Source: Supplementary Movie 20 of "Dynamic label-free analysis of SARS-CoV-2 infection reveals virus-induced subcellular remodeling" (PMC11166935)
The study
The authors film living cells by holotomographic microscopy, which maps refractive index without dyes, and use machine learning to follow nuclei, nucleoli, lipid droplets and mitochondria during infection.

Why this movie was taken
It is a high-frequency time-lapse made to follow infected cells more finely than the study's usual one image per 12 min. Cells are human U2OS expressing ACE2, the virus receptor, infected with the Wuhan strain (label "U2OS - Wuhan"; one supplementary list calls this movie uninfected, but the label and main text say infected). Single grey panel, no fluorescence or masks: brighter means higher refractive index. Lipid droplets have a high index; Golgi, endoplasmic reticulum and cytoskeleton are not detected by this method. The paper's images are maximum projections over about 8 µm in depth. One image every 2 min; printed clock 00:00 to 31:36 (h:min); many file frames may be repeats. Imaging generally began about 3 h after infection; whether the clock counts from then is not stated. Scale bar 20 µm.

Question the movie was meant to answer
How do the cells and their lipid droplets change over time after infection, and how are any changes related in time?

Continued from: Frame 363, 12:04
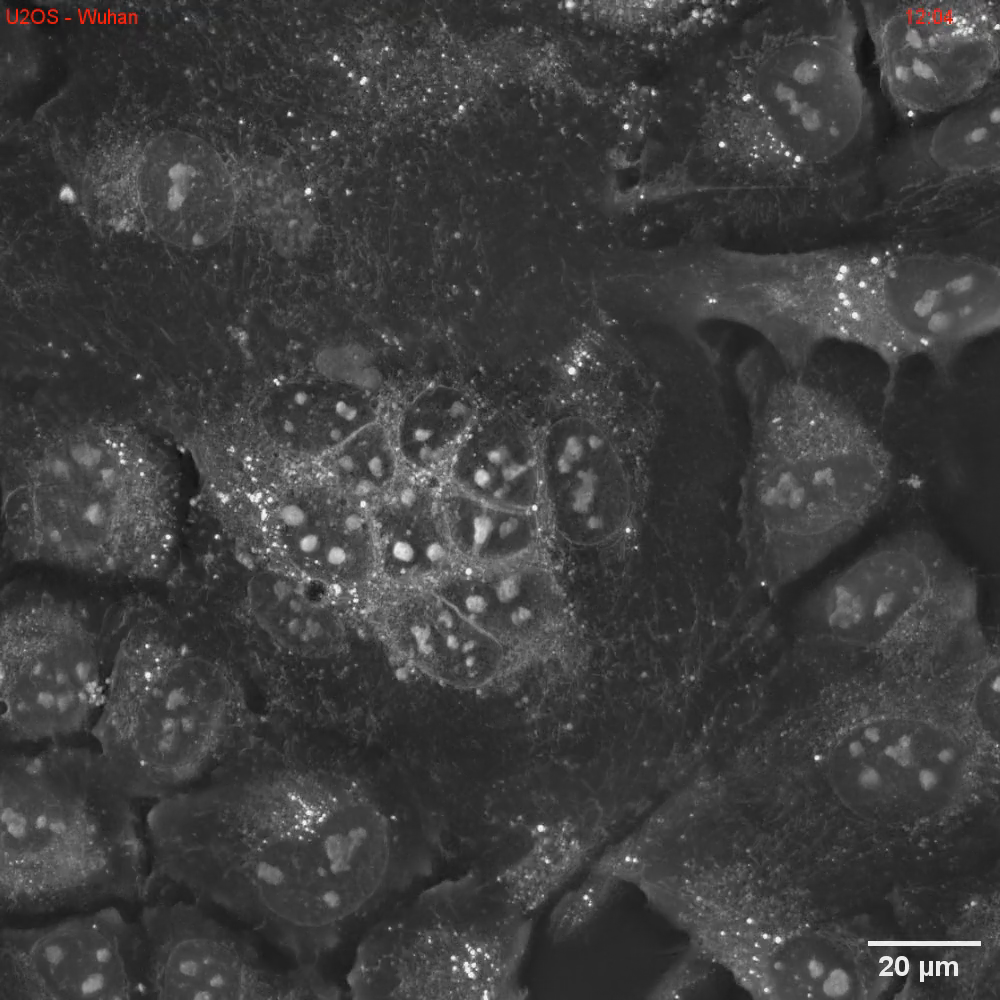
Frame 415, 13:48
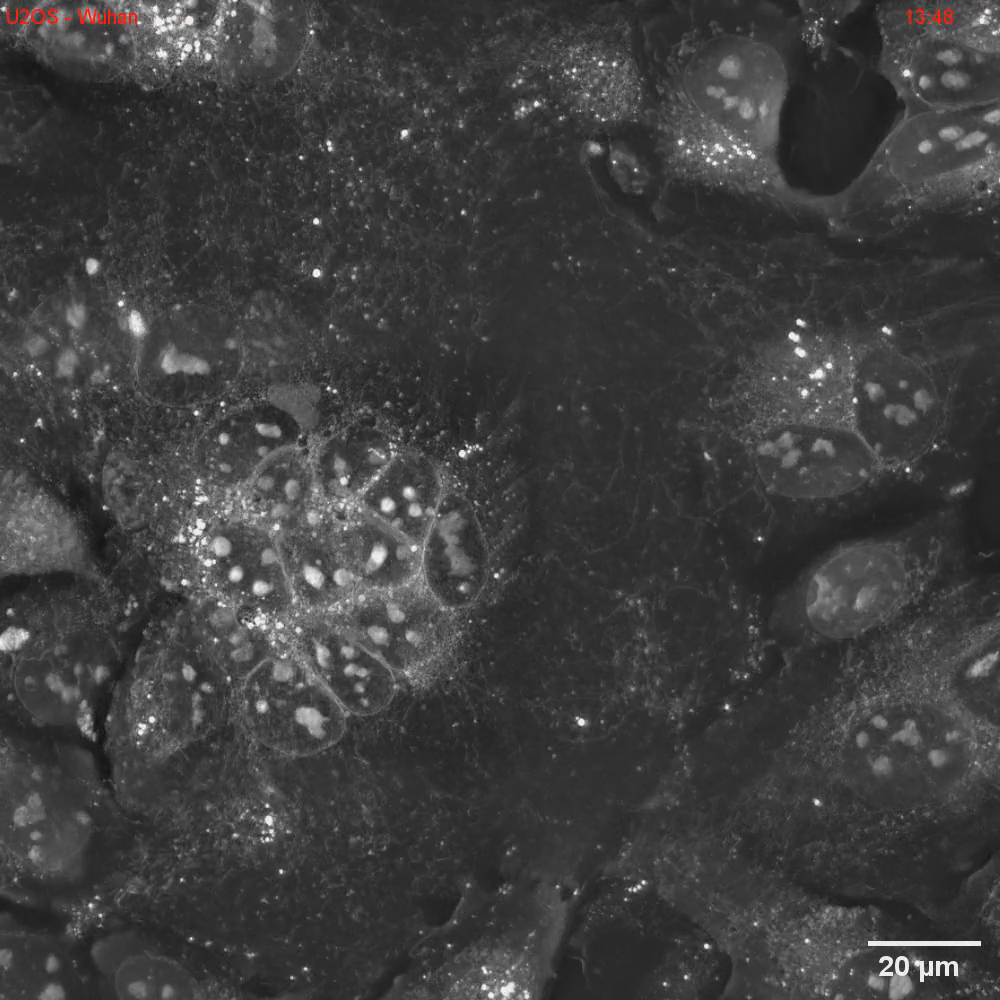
The syncytium is still enlarging, and its nuclei gather faster than its other contents. The single-nucleus cell below it loses its margin by about 12:40, and its nucleus then travels up and presses against the cluster in a straight seam by 13:48. Its droplet patch lags behind, so active transport along microtubules, probably by dynein, fits better than movement of a whole cell.

The left neighbour rounds up, divides at about 13:00, and its daughters again diverge: one stays dense and sharply edged, while the other flattens within about 15 minutes and its nucleus seems to lie in the syncytium's flank, probably fused as it respread. That cell's earlier dot gain may partly reflect thickening before mitosis.

To the right, two cells close their gaps and share one droplet-rich centre between abutting nuclei, probably a second fusion, possibly continuous with the central sheet.

Droplets rise on the syncytium's left flank and also grow: across the field their area increases by about 60% since 12:04, mostly through larger droplets. In the tissue that stays in view around the cluster the gain is about a quarter, too small to attribute to any one cell, but it points to some new storage or droplet growth beyond pooling. The nuclei remain intact.

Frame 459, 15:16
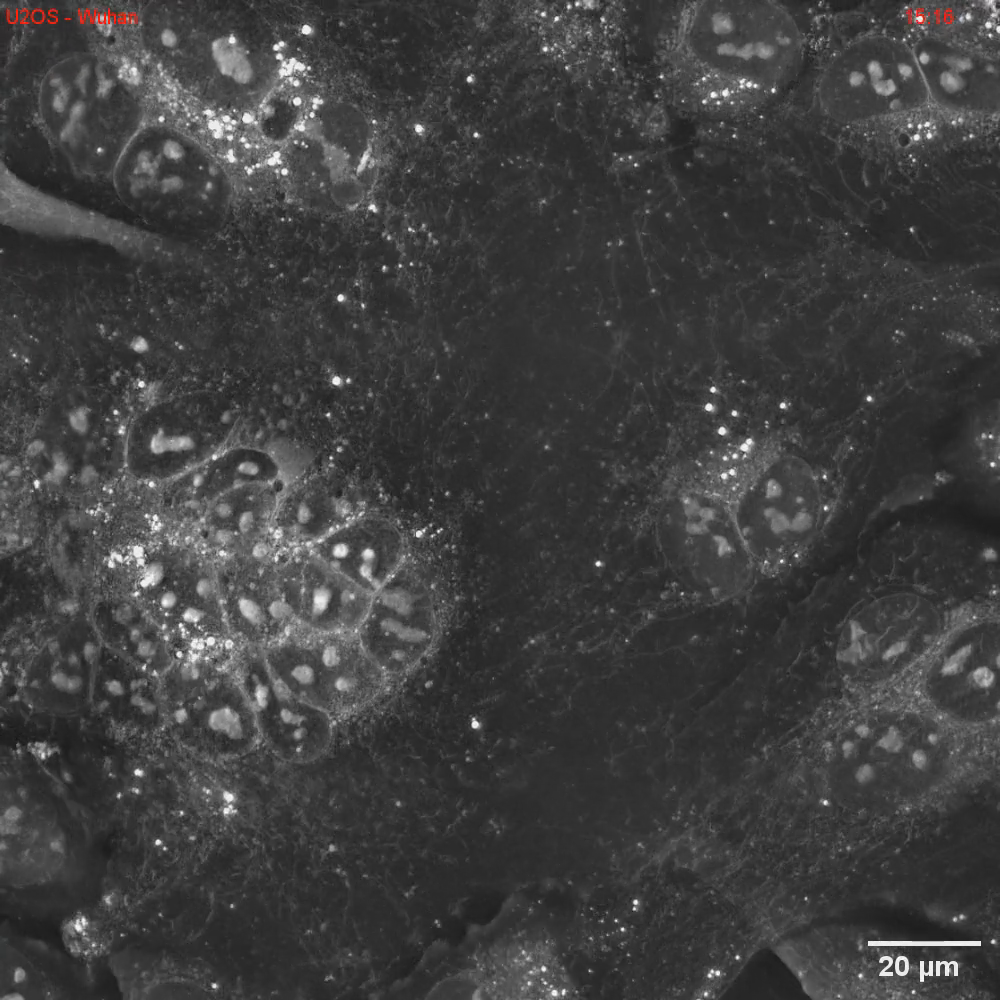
Cell fusion is now spreading through much of the layer, while the central syncytium keeps pulling nuclei inward. The nucleus above it closes a gap of several micrometres by about 14:35 and then flattens against the cluster, still with its dense nucleolus. Most of the cleft along the left flank is lost over the same period, leaving two or more nuclei beside the cluster without clear margins; these cells have probably fused, though overlap remains possible.

At right, the dense, sharply edged cell abruptly flattens between about 14:04 and 14:20, and its nucleus settles beside two others around a granular centre. Membrane merger would explain this, but so would respreading. The droplet-rich pair tightens along a seam and shifts several micrometres toward the main cluster, supporting cytoplasmic continuity without proving it.

Another probable syncytium enters at upper left, with about four nuclei around plentiful large droplets and a few vacuoles. It was mostly out of view before, so its droplets cannot be called new. Elsewhere droplets stay clustered, and nuclei look intact, with no clear death.

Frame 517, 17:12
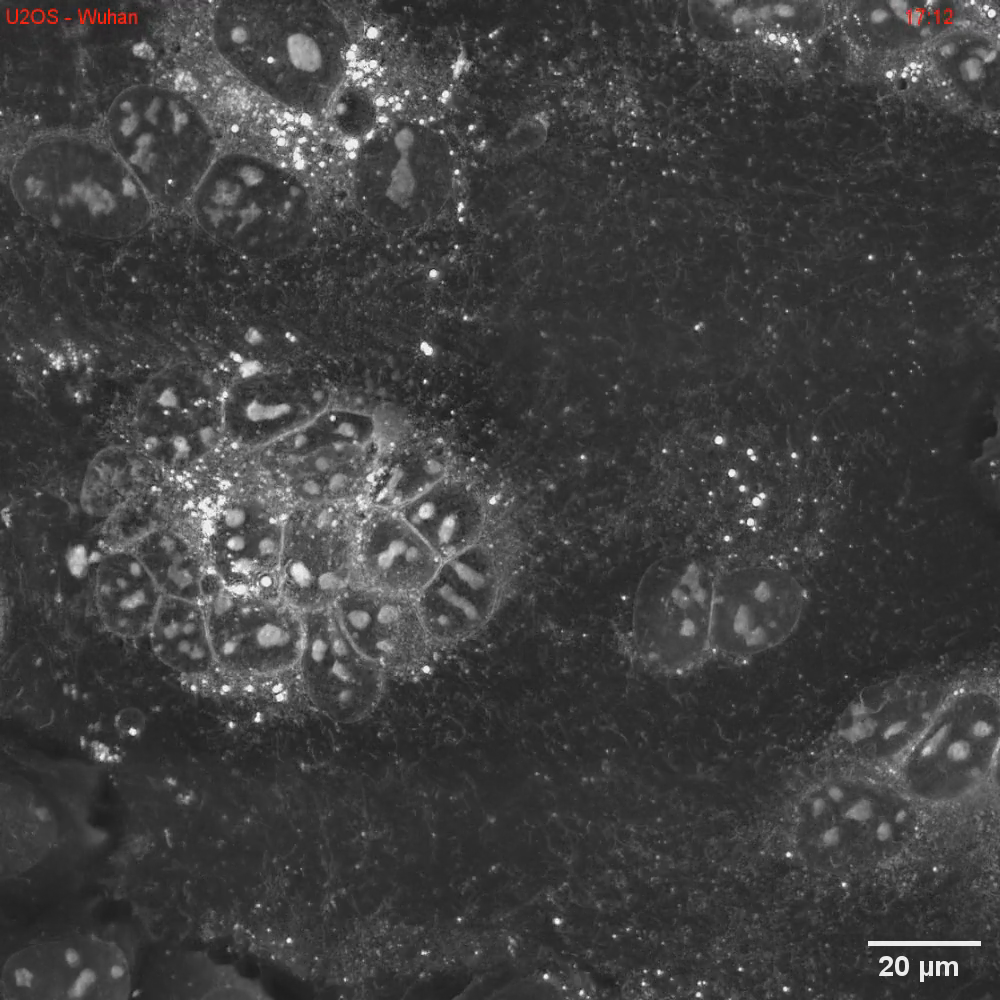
The central syncytium is becoming one shared body: its nuclei pack into a rosette around a droplet-rich core, while the sheet around it loses its remaining internal borders. The left-flank nuclei press in along straight seams, as expected if dynein hauls them toward pooled microtubule-organising centres. Between about 15:36 and 16:12, the sharp edge separating the right-hand pair from the trio below flattens away. The two groups have probably fused, though respreading could also hide an edge.

That pair's nuclei then move faster than their droplets, leaving them several micrometres behind, while the gap to the main cluster roughly halves to 20–25 µm. This strengthens the case for continuity and for selective nuclear transport.

At upper left, a dense process flattens and another nucleus abuts the droplet-rich group by about 16:32, making five.

The core's droplets look more concentrated, with a few larger ones, but pooling could explain this. Peripheral threads look shorter, perhaps from mitochondrial fragmentation. Most nuclei remain intact.

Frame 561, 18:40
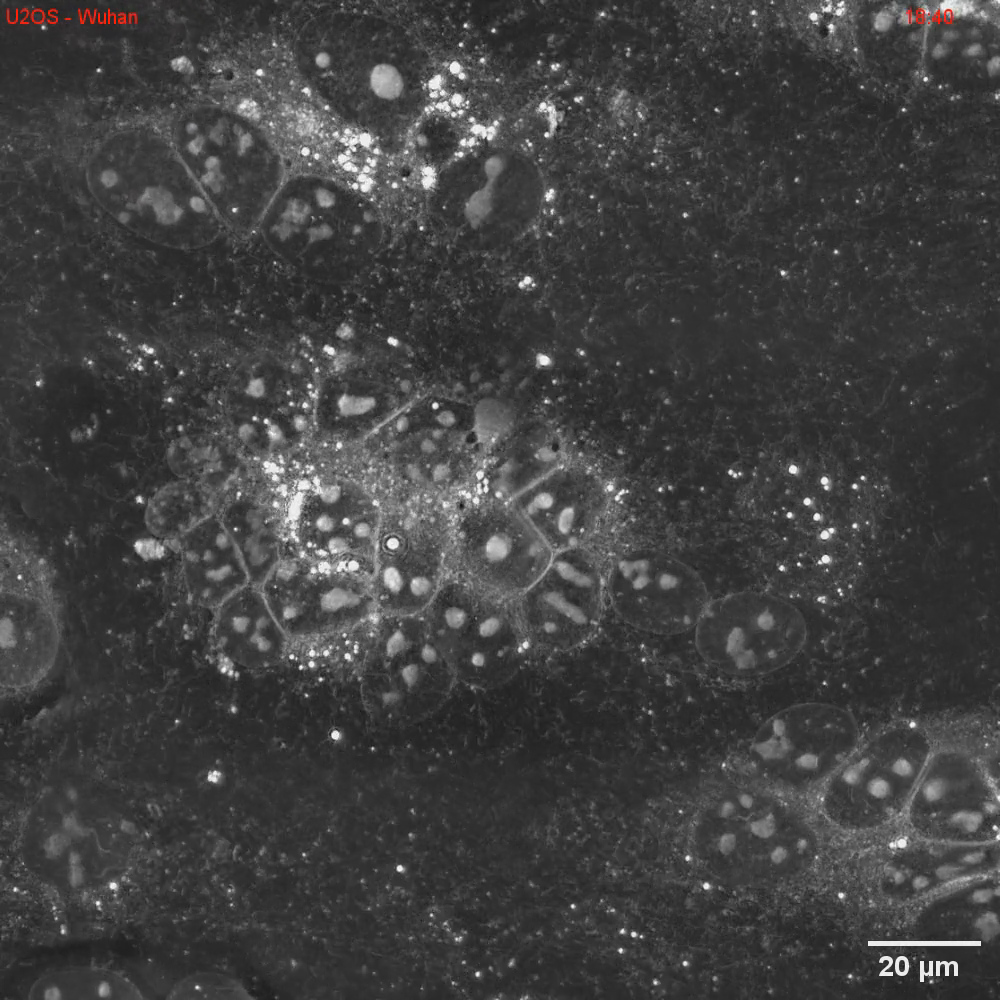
The central syncytium hauls in the right-hand pair of nuclei, closing the remaining gap of about 22 µm in under 90 minutes. By about 18:12 their shared seam pulls apart; by 18:40 the leading nucleus touches the cluster and the other trails it in single file. Their droplets advance only a few micrometres, the strongest support yet for one continuous cytoplasm in which motors, probably dynein, grip nuclei selectively.

The lower-right group also draws closer by roughly 25 µm, with at least six nuclei now in view around granular cytoplasm, so it may belong to the same network. At lower left, the cleft beside a single-nucleus cell disappears between about 17:28 and 17:58 as the cell flattens, suggesting another fusion, though respreading is possible.

Core droplets pack more tightly without a clear overall rise, favouring redistribution over new storage. Some nucleoli become rounder, perhaps by coalescence or altered ribosomal RNA synthesis, but most nuclei remain intact.

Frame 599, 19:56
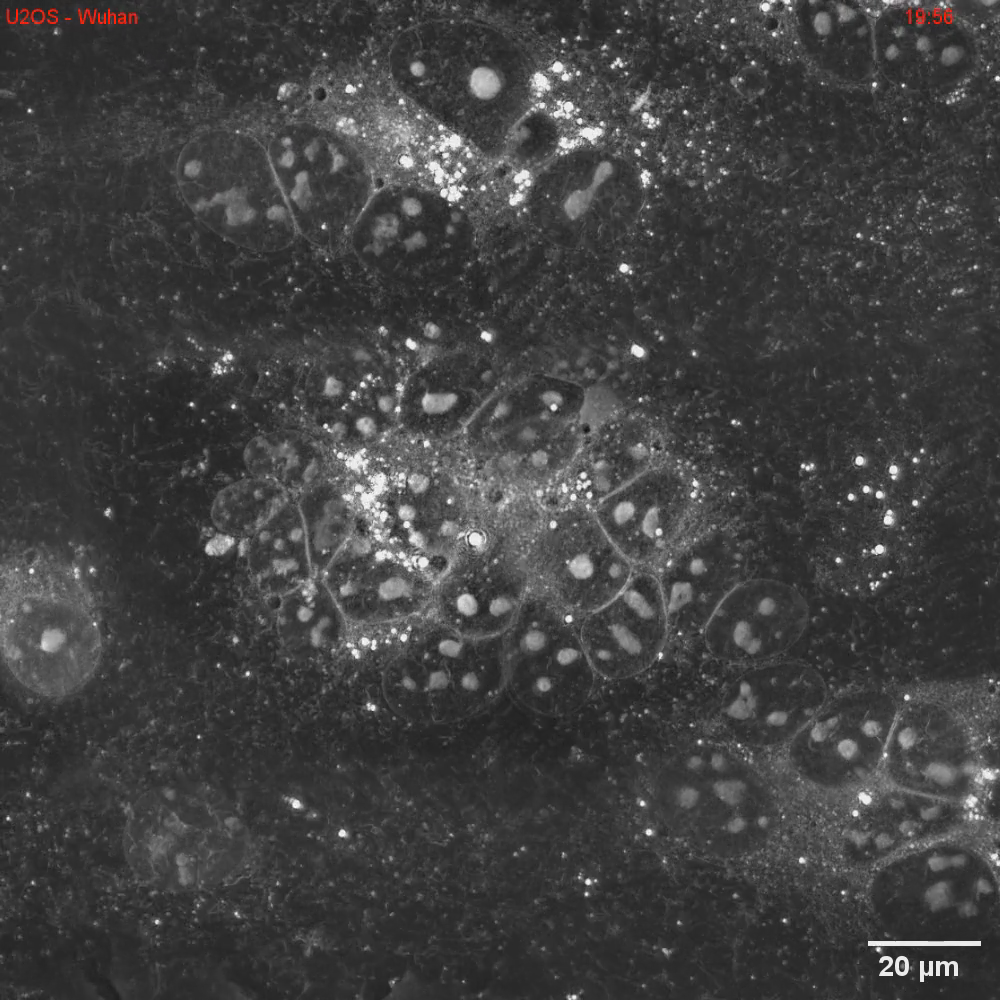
The syncytium is now drawing in whole groups of nuclei, so its shared cytoplasm probably extends well beyond the central rosette. Relative to the rosette, the lower-right group travels about 20 µm inward, its nuclei keeping their order, until its leading nucleus almost touches the trailing nucleus of the earlier pair. Together they form a nearly continuous file with no visible margin between them. The upper-right pair also shifts inward by over 20 µm, while scattered droplets nearby move only about 5 µm, again favouring motor-driven nuclear transport over sliding of whole cells.

Inside the rosette, several lower nuclei move outward by about 4 µm, opening a clearer granular centre. Pooled microtubule-organising centres and organelles probably occupy it and hold the nuclei in a ring.

At left, a single-nucleus cell loses its sharp edge but drifts away from the cluster, so respreading is as likely as fusion. Droplets stay on the rosette's left side and rise slightly, by roughly a tenth in the tissue that stays in view. Nuclei remain intact.

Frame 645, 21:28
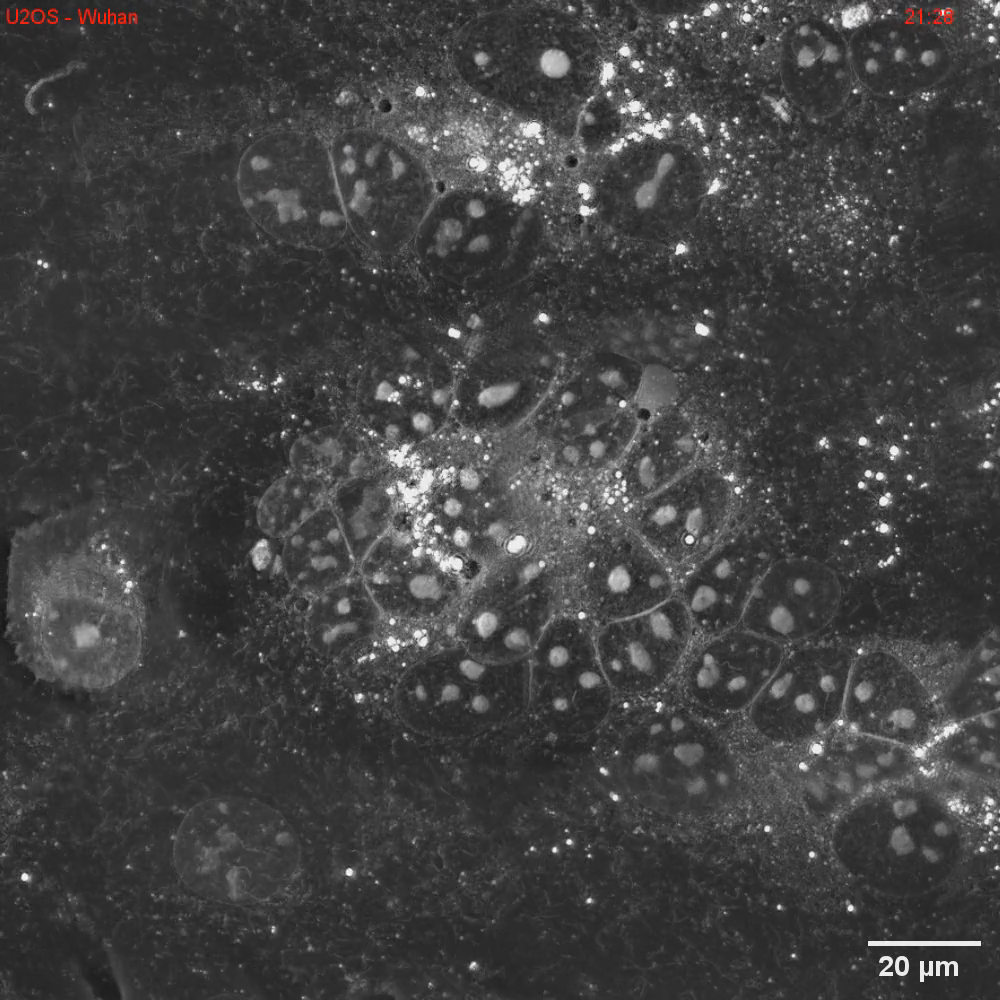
The central syncytium docks the lower-right file of nuclei onto its rosette. Relative to the rosette, the file moves about 17 µm inward in 92 minutes, roughly 11 µm per hour; the last gaps close and straight seams form where nuclei press together. Its droplets and granular cytoplasm travel almost equally far, so here the cytoplasm probably contracts or flows as a whole, with motors adding to it. That limits the selective nuclear transport I inferred from the earlier pair. As the newcomers crowd in, the lowest rosette nuclei slide a few micrometres sideways.

The droplet-rich group above does not approach, so it probably has its own organising centre, even if its cytoplasm is continuous. At far left, a thick single-nucleus cell keeps a sharp, scalloped edge, so at least one neighbour remains unfused.

A small vacuole enlarges beside the smooth, nucleolus-free body at the rosette's upper right. This body has stayed with the same nuclei since it appeared in the cell that met a mitotic neighbour near 07:12, so it is probably a nucleus re-formed inside a syncytium that has not rebuilt nucleoli. Droplets increase slowly, by about a tenth in the tissue that stays in view, and nuclei remain intact.

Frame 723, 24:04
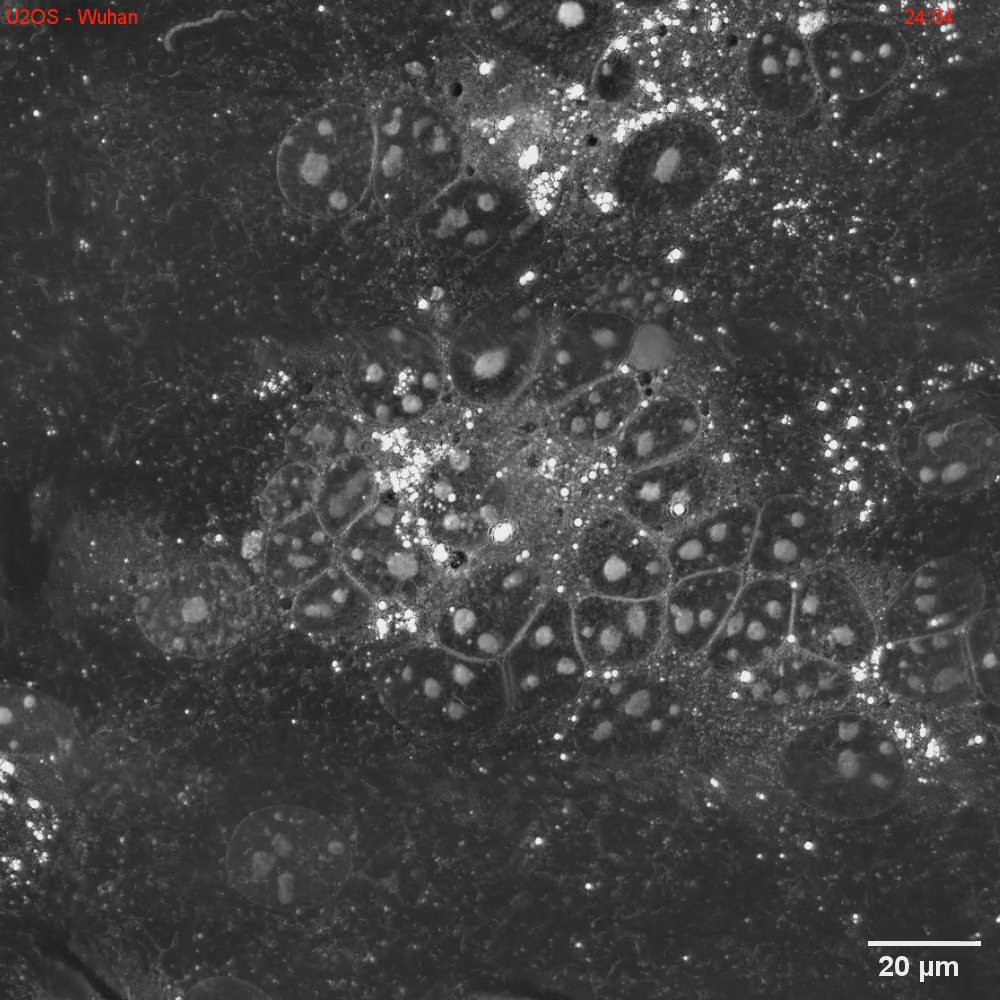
The syncytium is probably taking in the last clearly separate neighbour in view. That thick single-nucleus cell keeps its scalloped edge at first, then flattens and loses it by about 22:50. Its nucleus moves about 20 µm toward the rosette, nearly touching it by 24:04, with no margin visible between them. Edge loss before arrival fits fusion then nuclear hauling, though respreading and crawling remain possible.

The lower-right file still packs in, but at roughly 5 µm per hour, half its earlier speed, perhaps because nuclei crowd the rim. Its droplets again travel with it, supporting bulk contraction or flow. The upper group keeps its distance, but compacts sideways: its left pair and the droplets beside it shift together by about 10 µm toward the group's other nuclei, so flow or contraction explains this better than motors pulling nuclei to a droplet-rich centre.

In that group, a dumbbell-shaped nucleolus shortens into one compact body, and others look rounder. Nucleoli behave like liquid, so coalescence or reduced ribosomal RNA synthesis could explain this.

Droplets rise in the rosette core, by roughly a quarter over about the same area, which sideways pooling alone does not easily explain; new storage or droplet growth is likely. Nuclei remain intact.

